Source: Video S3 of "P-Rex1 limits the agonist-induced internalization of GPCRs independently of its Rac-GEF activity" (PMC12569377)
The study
P-Rex1 is an activator of the small GTPase Rac that acts downstream of G protein-coupled receptors. The authors test whether it also has a role in the trafficking of such receptors, including S1PR1, the receptor for the lipid sphingosine 1-phosphate (S1P).

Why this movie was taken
It is the live-cell counterpart of experiments on fixed cells. HEK293 cells stably expressing S1PR1-GFP (green, the receptor) were transiently transfected with mCherry-P-Rex1 (red), so cells in one field can differ in red signal. A companion movie shows HEK293-S1PR1 cells without mCherry-P-Rex1. Cells were serum-starved for about 6 h, then imaged by widefield fluorescence at 37°C, with GFP and mCherry frames every 30 s over 45 min. Medium containing 100 nM S1P replaced the starvation medium at the flash in the movie; the exact frame is not stated. Single panel, green and red overlaid; no printed clock or scale bar.

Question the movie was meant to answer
Where is S1PR1-GFP in the cells before and after S1P is added, and does its distribution over time depend on the presence of mCherry-P-Rex1?

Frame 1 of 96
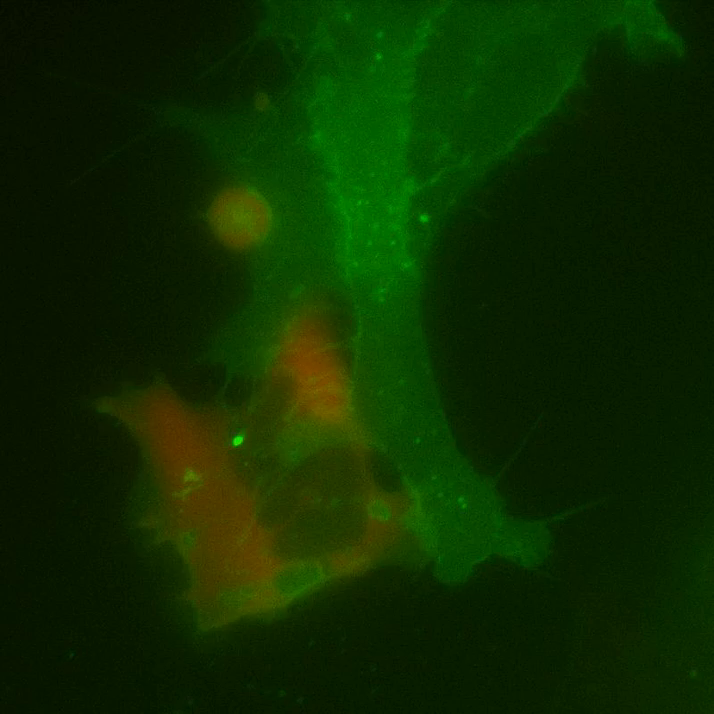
S1PR1 is a G protein-coupled receptor that sits in the plasma membrane and signals through Gi when it binds S1P. In other work, agonist-bound S1PR1 is phosphorylated by GRKs, recruits arrestin and is internalised into endosomes, which dampens the response. P-Rex1 is a Rac activator, mainly cytosolic in starved cells, that PIP3 and Gβγ bring to the membrane and switch on (PMC4813545). The experiment asks whether P-Rex1 also alters this receptor traffic, with P-Rex1-negative neighbours as an internal comparison.

The cells are in the starved, pre-S1P state, with little agonist to drive uptake. In the elongated region without detectable mCherry-P-Rex1, S1PR1-GFP spreads over the surface, outlines the edges and extends into thin processes, as expected for a membrane receptor. Receptor-rich lines running down this region look like the margins of two overlapping cells. The scattered puncta are probably endosomes from basal or constitutive traffic, although widefield imaging cannot separate them from surface clusters.

In the expressing cells, mCherry-P-Rex1 fills the cytoplasm without obvious enrichment at the edge and leaves out a large oval nucleus, which a short P-Rex1-filled cleft indents. Their S1PR1-GFP is dimmer, but marks the margins, an irregular internal cluster and the rims of several smaller P-Rex1-free compartments, probably vacuoles. The rounded expressing cell is probably poorly attached or unhealthy. These baseline differences mean that each cell is best compared with itself after S1P.

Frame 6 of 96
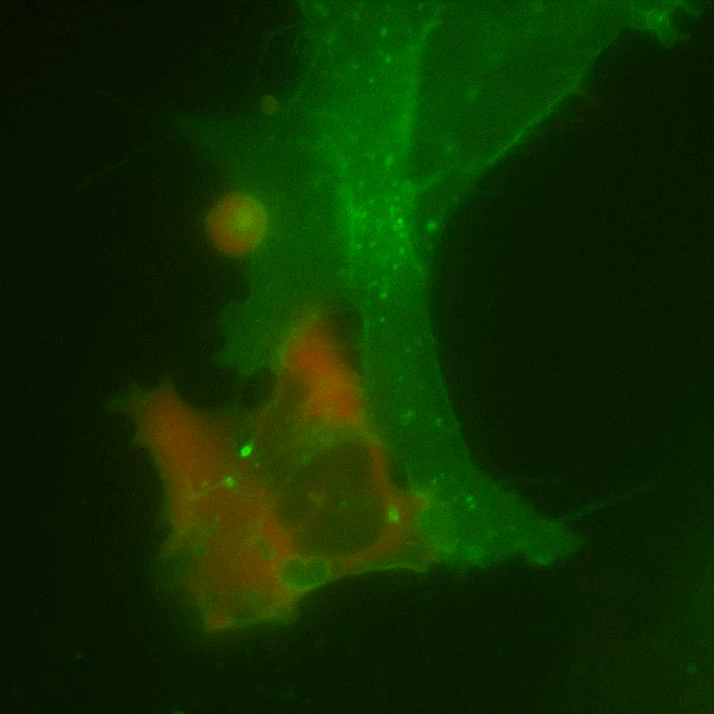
Receptor-carrying membranes are being remodelled over these 2.5 minutes or so, with no clear mass removal of S1PR1-GFP from the surface. The blank flash is the skipped frame just before this one, so S1P has only now arrived and most of this change is basal traffic.

In the P-Rex1-negative region, surface receptor persists while puncta become brighter and more numerous in the narrow part. This began before the flash and steps up across it. The whole field shifts slightly at the medium change, so refocusing could contribute. The foot replaces rounded lobes with a broader lamella.

In the expressing cells, the irregular internal cluster draws out into a tubule with a bright end, suggesting endosomal sorting or fusion. One receptor-rimmed vacuole shrinks progressively to a compact bright spot, and a larger one becomes two-lobed, all largely before S1P. Shrinkage this fast fits a maturing macropinosome, which Rac activity could promote, though that is a guess. mCherry-P-Rex1 stays cytoplasmic, without visible membrane recruitment.

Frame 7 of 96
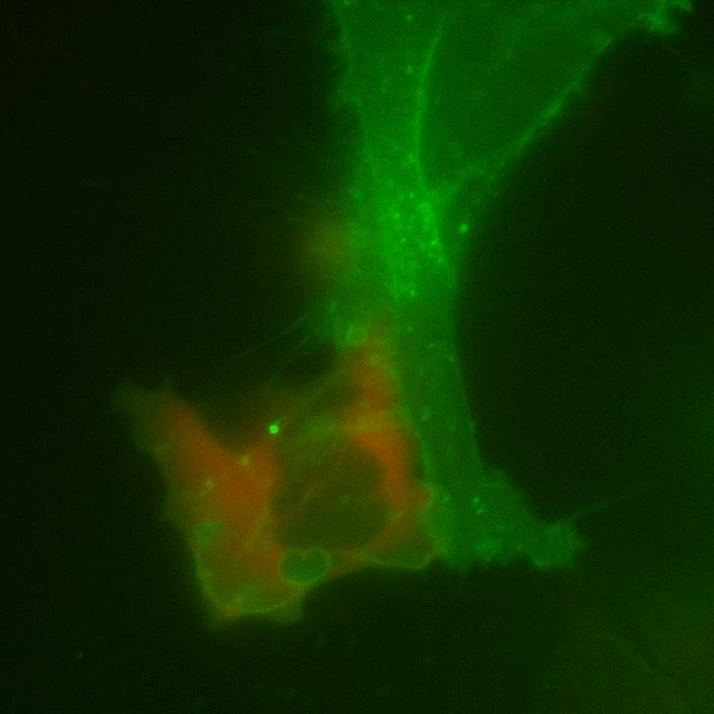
The cells have lost part of their grip on the substrate within a single frame interval, in the first minute or so after S1P. The thin lamella on the flank of the P-Rex1-negative region collapses into its body, leaving fine receptor-bearing threads that look like retraction fibres. The narrow part shifts the same way while the foot stays anchored. The adjoining top of the P-Rex1-expressing cell is dragged along, and the rounded cell is displaced out of focus. The substrate itself does not move, so the cells do.

Such abrupt, same-direction movement probably reflects elastic recoil after adhesions gave way, perhaps through shear from the medium change. It is not a necessary result of the switch, since S1PR1 cells in the companion movie hold still across the same step. S1P-driven Rho contractility is also possible, as HEK293 cells express other S1P receptor subtypes (PMC6294635).

S1PR1-GFP still covers the surface. Its brighter signal in the narrow part fits membrane gathered into a thicker region, and the puncta show no clear increase, so this is not evidence of internalisation. The P-Rex1 cell keeps its large receptor-rimmed vacuole, and mCherry-P-Rex1 remains cytoplasmic.

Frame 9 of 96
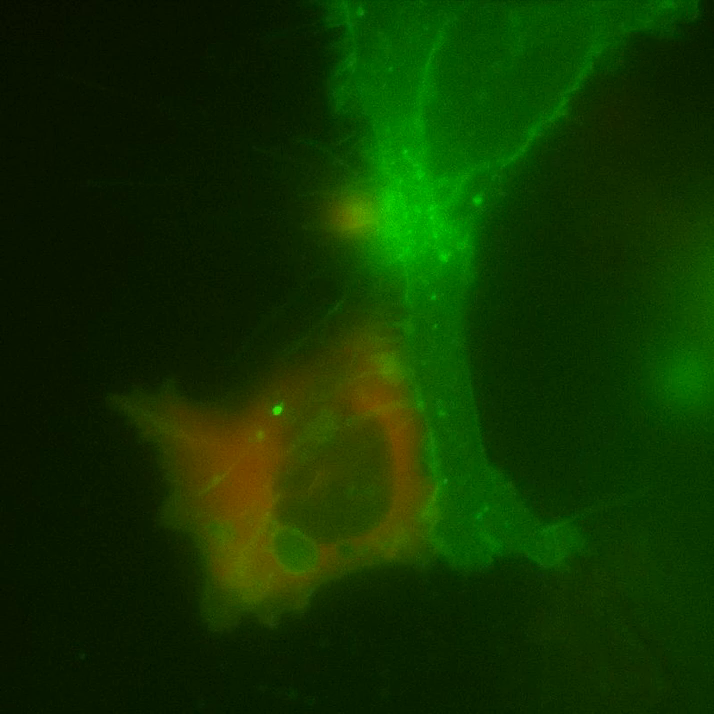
The P-Rex1-negative region keeps contracting toward its narrow part, more gradually than in the abrupt recoil, with new retraction fibres along its flank. S1PR1-GFP there grows brighter but hazier, so thickening explains it better than endosome formation, and the surface receptor persists. A blurred, receptor-positive body drifting in is probably a detached cell, which supports weak adhesion or medium flow, though S1P-driven contraction remains possible.

The P-Rex1-expressing cell is reshaping its margin. The sharp S1PR1 line along its lower edge gives way to a softer, scalloped border with small lobes, as if folded membrane had opened into lamella. Rac-driven ruffling could do this, but defocus may contribute, so it does not show receptor loss. The two-lobed vacuole rounds into a single oval, as expected after fusion or relaxation of a deformed membrane. mCherry-P-Rex1 still shows no clear membrane recruitment.

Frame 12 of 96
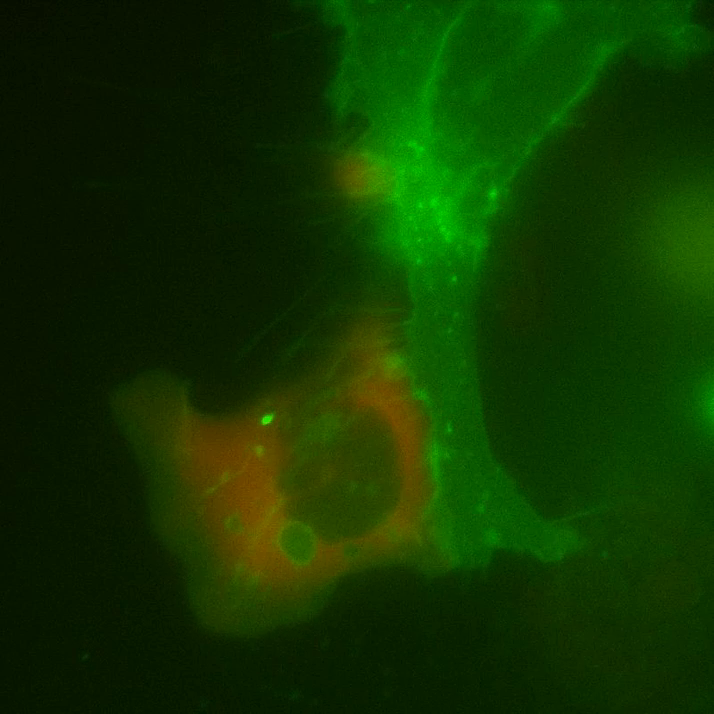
The P-Rex1-expressing cell is spreading: over about 90 s its free sides, away from the neighbour, replace spikes and scallops with broad, smooth lamellae. This steady advance supports the earlier idea of opening ruffles over defocus alone. It comes within about 2–3 minutes of S1P and fits Rac-driven branched actin growth, since S1P acting through Gi, Gβγ and PI3K could activate P-Rex1 this quickly. Still, spreading could also be recovery from the recoil. S1PR1 cells in the companion movie, which did not recoil, keep a nearly constant outline at this stage, which separates neither explanation. S1PR1-GFP extends through the lamellae, so receptor remains at the surface, while mCherry-P-Rex1 is faint there, as expected in thin cytoplasm, with no edge enrichment. The receptor-rimmed vacuole persists.

The P-Rex1-negative region shows no comparable spreading at its foot, which pulls in slightly, although a small lamella widens at its far upper corner. S1PR1-GFP puncta and short clusters in its narrow part look sharper, perhaps early endosomes, but refocusing as the thick region moves could do the same. Its surface signal persists, so neither shows clear net internalisation yet.

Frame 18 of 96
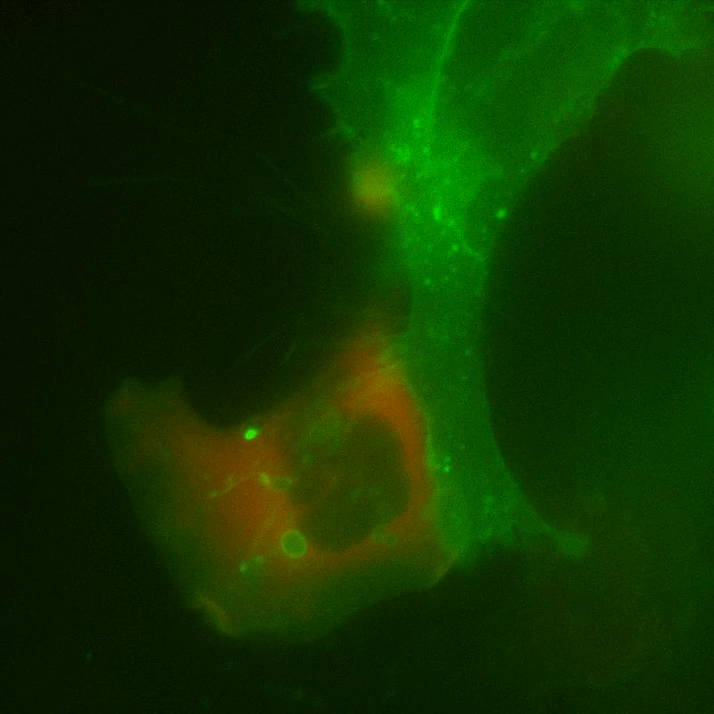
The P-Rex1-expressing cell keeps spreading over these 3 minutes, and its margin starts to fold. Lamella gradually fills the concavity along its lower side, while narrow ridges appear at two lower corners, one from about frame 15 and the other by frame 18. Both S1PR1-GFP and mCherry-P-Rex1 are brighter in these ridges, which fits Rac-driven ruffling. Folded membrane and cytoplasm would brighten both signals, so this is not clear P-Rex1 recruitment. The vacuole contracts and its receptor-bearing rim sharpens, probably as it loses fluid and its membrane is concentrated, although focus could add to this. The tubule and small neighbouring ring-like compartments suggest continuing endosomal sorting.

In the P-Rex1-negative region, S1PR1-GFP puncta become more discrete in the narrow part as the surrounding haze declines, but do not become more numerous there, so flattening may only unmask existing vesicles. Small puncta do increase in the upper body, away from the thickest part, which better supports early internalisation about 6 minutes after S1P. Surface receptor clearly remains, and the foot draws into a thinner tail. A faint neighbour beyond the foot has also been spreading toward it since about frame 7, so spreading is not confined to the clearly P-Rex1-expressing cell.

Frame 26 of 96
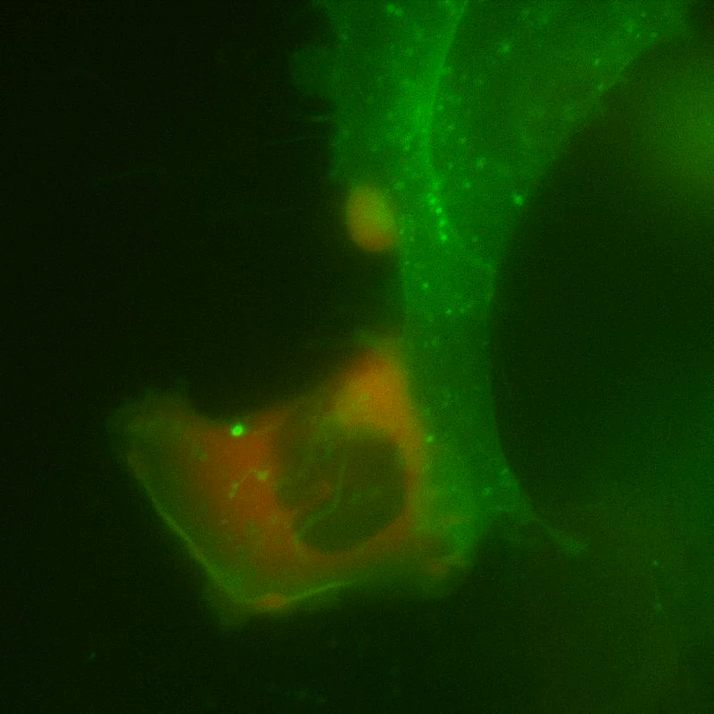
S1PR1 is now following visibly different routes in P-Rex1-expressing and P-Rex1-negative cells. In the P-Rex1-expressing cell, the corner ridges join into a nearly continuous receptor-rich fold along the free margin. By the end it lies behind a faint outer rim, as a ruffle folding back would. mCherry-P-Rex1 brightens locally at one corner, but thicker cytoplasm could explain that. The receptor-rimmed vacuole shrinks to a bright spot and disappears as a long S1PR1-positive tubule extends from it across the nucleus within a minute or two. Its membrane probably tubulated, as in endosomal recycling. The tubule starts outside the nucleus and runs past the tip of the P-Rex1-lined nuclear cleft, so a nuclear fold explains it less well. No sustained rise in puncta appears here.

In the P-Rex1-negative region, discrete S1PR1 puncta are now scattered widely through the upper body, beyond the flattening narrow part, which strengthens the case for internalisation; substantial surface receptor remains. The receptor line ending at the concave margin is most simply the border between two overlapping cells, and several puncta now align along it.

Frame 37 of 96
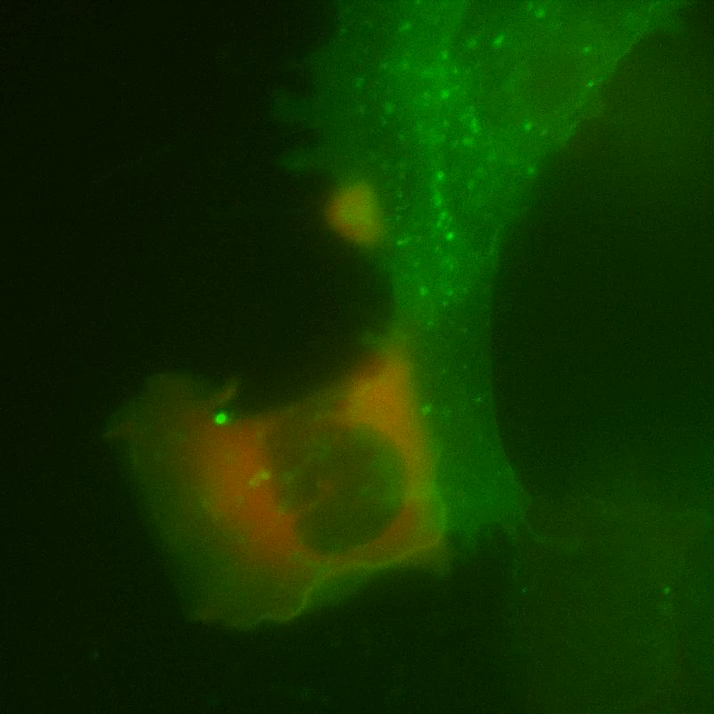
S1PR1 keeps moving into endosome-like compartments in the P-Rex1-negative region. Over about 5.5 minutes its puncta become larger and brighter, gathering in the central upper body and along the border line while staying sparse toward the foot. The progressive change fits endosomes fusing and moving inward after agonist-driven uptake, although cell thickness and focus may contribute. The receptor line at the cell–cell border fades as its row of puncta loosens. Diffuse surface receptor remains, and the upper flank extends lobes, so protrusion is not confined to P-Rex1-expressing cells.

The P-Rex1-expressing cell cycles its ruffles: the fold on its outer side moves inward and disappears as lamella spreads beyond it, while receptor-rich folds persist or re-form along the lower margin. This supports active Rac-dependent actin turnover. The receptor tubule over the nucleus curls and breaks up within a few frames, while the mCherry-P-Rex1-lined cleft stays, so the two are separate structures. The cytoplasmic tubule compacts. Receptor puncta do not accumulate comparably here, consistent with reduced internalisation, but faster recycling or the lower receptor level could explain this. mCherry-P-Rex1 remains mainly cytoplasmic.

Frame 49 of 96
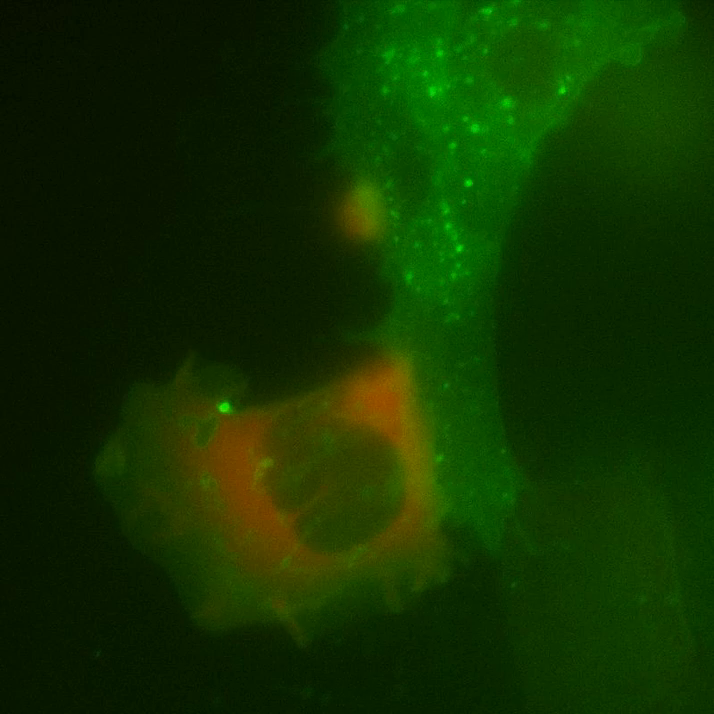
P-Rex1-expressing and P-Rex1-negative cells keep handling receptor membrane differently over these 6 minutes or so. In the P-Rex1-negative region, S1PR1 becomes concentrated in larger and brighter compartments around the upper nucleus, with no clear fall in their number, consistent with continuing agonist-driven uptake, endosome fusion and inward transport. Another group persists along the narrow part, while the foot stays sparse. Diffuse receptor remains, so surface clearance is incomplete. The flank lobes withdraw as lamella extends at the upper corner.

The P-Rex1-expressing cell repeatedly raises and loses receptor-rich folds along its lower margin, ending with short radial folds, and broadens its outer lamella. Late in the interval, irregular P-Rex1-free compartments with S1PR1 rims appear in the cytoplasm behind this lamella. They are probably macropinosomes formed from ruffles, giving receptor a bulk entry route, though surface invaginations could look similar. Small puncta still do not accumulate comparably, and mCherry-P-Rex1 shows no clear edge recruitment. The nuclear cleft, lined with mCherry-P-Rex1, is unchanged.

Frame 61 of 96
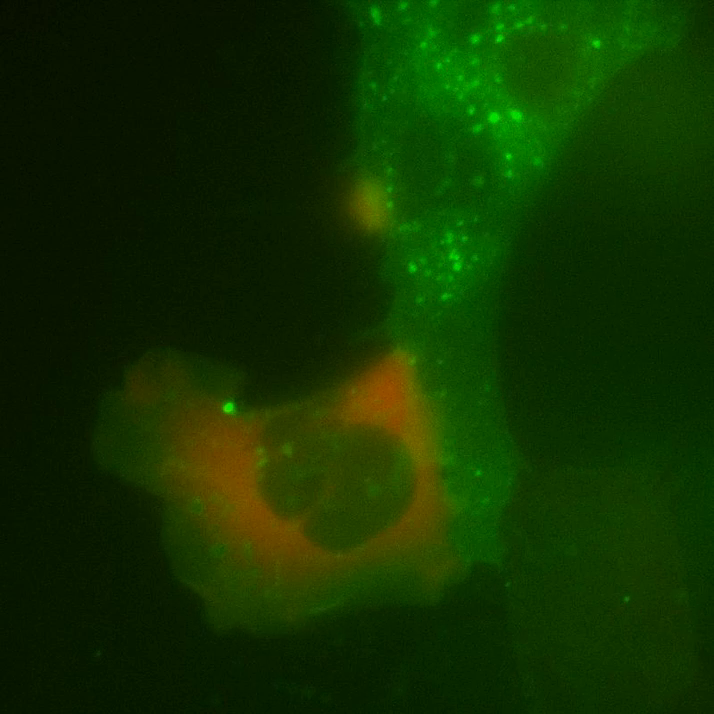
S1PR1-bearing endosomes in the P-Rex1-negative region gather into two clusters over about 6 minutes. One lies beside the upper nucleus, where two compartments become especially large and bright, and the other tightens in the narrow part. The total punctate signal climbs until about frame 56, some 25 minutes after S1P, and then levels off, as if entry and exit were coming into balance. The oval clearing between the clusters is probably a second nucleus, which supports two cells, each collecting endosomes near its own nucleus. This fits fusion and inward transport, probably along microtubules, while diffuse receptor persists.

In the P-Rex1-expressing cell, an irregular compartment rounds into an S1PR1-rimmed ring, then shrinks and disappears. That sequence favours a maturing macropinosome over a surface invagination. A receptor-rich ruffle forms along the lower outer margin, sweeps inward and dissolves as lamella remains beyond it. The outer side becomes indented between two lobes. A late mCherry-P-Rex1 patch in the upper lobe lacks a matching receptor increase, so it could be local recruitment or simply thicker cytoplasm. The juxtanuclear S1PR1 tubule breaks into a few spots, without comparable endosome accumulation.

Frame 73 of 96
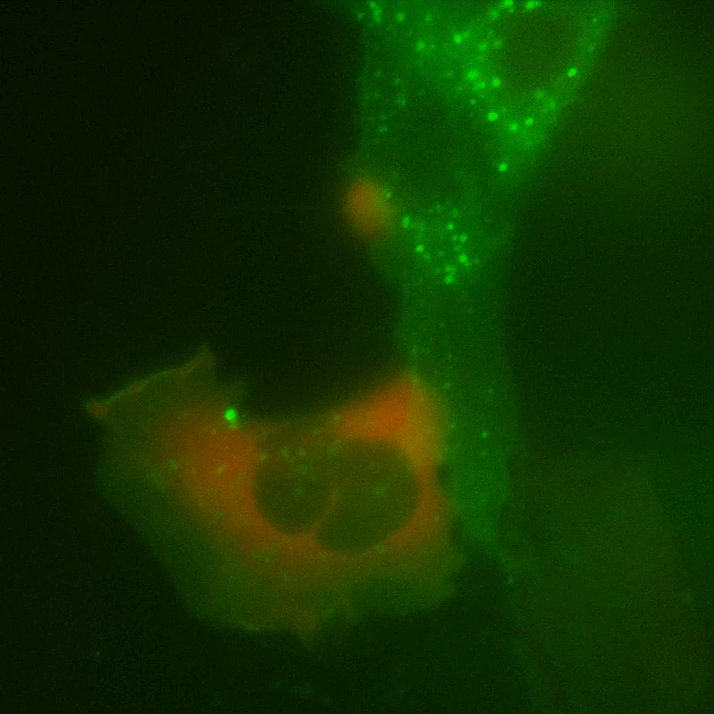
S1PR1 uptake in the P-Rex1-negative region seems to have given way to sorting of receptor already inside, as the punctate signal no longer rises. The two endosome groups persist, with larger, well-separated compartments around the upper nucleus, while diffuse receptor remains. One bright endosome travels from the edge of the lower group along the flank of the presumed lower nucleus and probably joins the upper group over 3–4 minutes, as motor-driven transport would allow. One long step between frames leaves its identity uncertain. A faint receptor-lined edge still reaches the concave margin just below its path, so it could have moved within one of two overlapping cells. The upper lamella withdraws, so thickening may add to the brightness there.

The P-Rex1-expressing cell fills its outer indentation with lamella and keeps cycling ruffles: a long receptor-rich fold builds along the lower margin and largely fades, then another spans the upper lobe between two pointed corners. The earlier mCherry-P-Rex1 patch turns within about 2 minutes into a fold carrying both signals, and similar patches come and go before the later fold, favouring thicker cytoplasm over recruitment. The P-Rex1-lined cleft reaches only partway across the nucleus, as one deeply lobed nucleus would show. Its receptor puncta remain few and small.

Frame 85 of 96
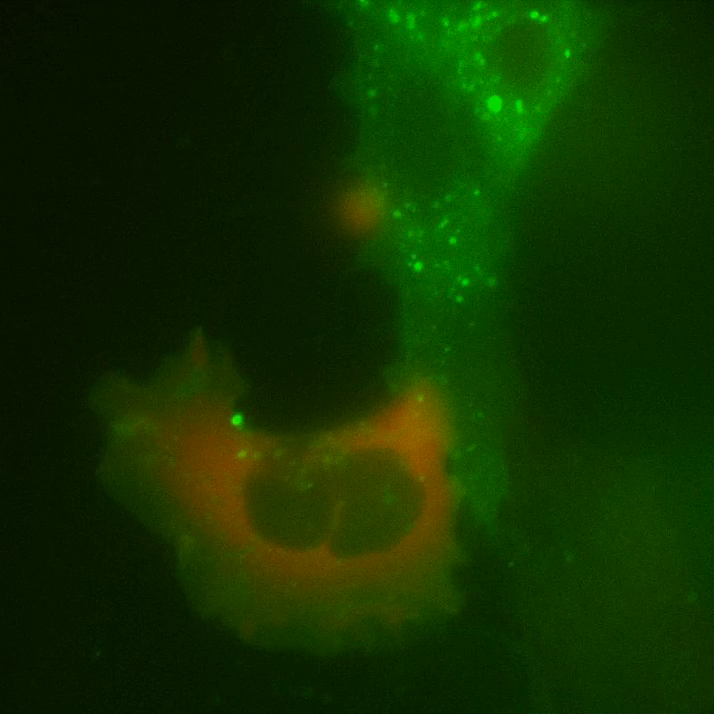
S1PR1-bearing endosomes in the P-Rex1-negative region keep being sorted and fused rather than increasing clearly in number. Between about frames 81 and 83, several compartments beside the upper nucleus give way to one much larger, brighter one that persists, which suggests fusion, although tight clustering would look similar in widefield. The lower group loosens and spreads along the narrow part, so inward gathering is not one-way. Diffuse receptor remains. At the end of the interval the upper cell's free margin pulls in within one frame, so local thickening may add to the brightness around its nucleus.

The P-Rex1-expressing cell remodels its free margin continuously. The fold spanning its upper lobe dissolves as lamella pushes past it, then divides into smaller lobes. The outer side becomes notched with pointed folds, while a lower-margin ruffle builds around frames 79–81 and flattens by the end. This sustained turnover fits Rac activity. Small receptor puncta align along the side of the nucleus facing the cell's concave margin, indicating limited endosomal traffic, still far less than in the neighbour. The nuclear cleft still ends partway across, as expected for one deeply lobed nucleus.

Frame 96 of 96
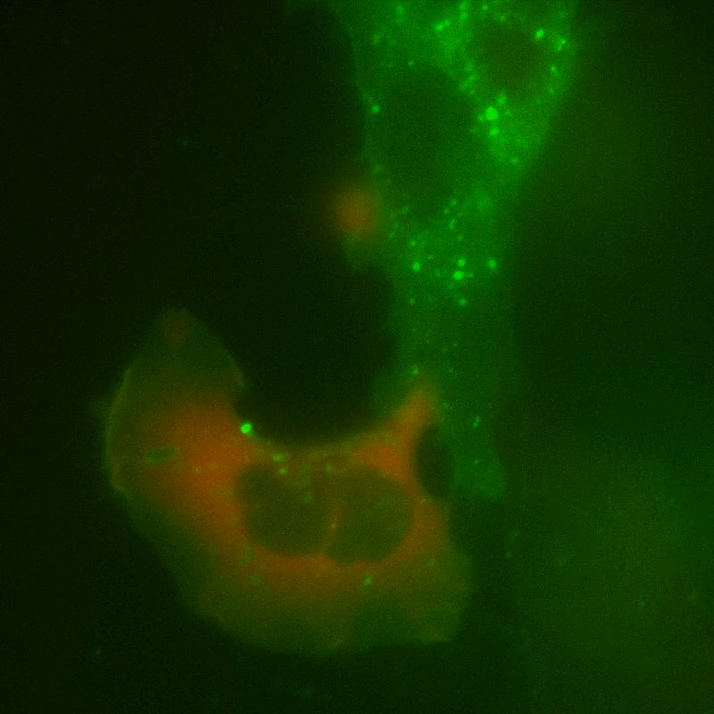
S1PR1 keeps its two distributions to the end. In the P-Rex1-negative region, endosomes remain abundant around the upper nucleus and below the presumed lower one, with diffuse receptor still present. The single large compartment gives way to a cluster of smaller bright ones, so my fusion reading weakens: tight clustering, or fusion followed by fission, fits better.

The P-Rex1-expressing cell merges its notched upper lobes into one smooth lamella, whose outer edge ends as a thin S1PR1-rich line, probably a fold or steep margin. Brief ruffles along the lower margin flatten, and small S1PR1-rimmed, P-Rex1-free compartments lie behind the lamella, probably macropinosomes. A gap lacking both signals opens steadily against the neighbour's foot, which shortens slightly; this is probably a contact peeling apart, though a vacuole is possible.

Overall, the contrast fits P-Rex1 limiting S1PR1 internalisation, but one expressing cell with less receptor at baseline cannot establish it. mCherry-P-Rex1 never shows clear membrane recruitment.

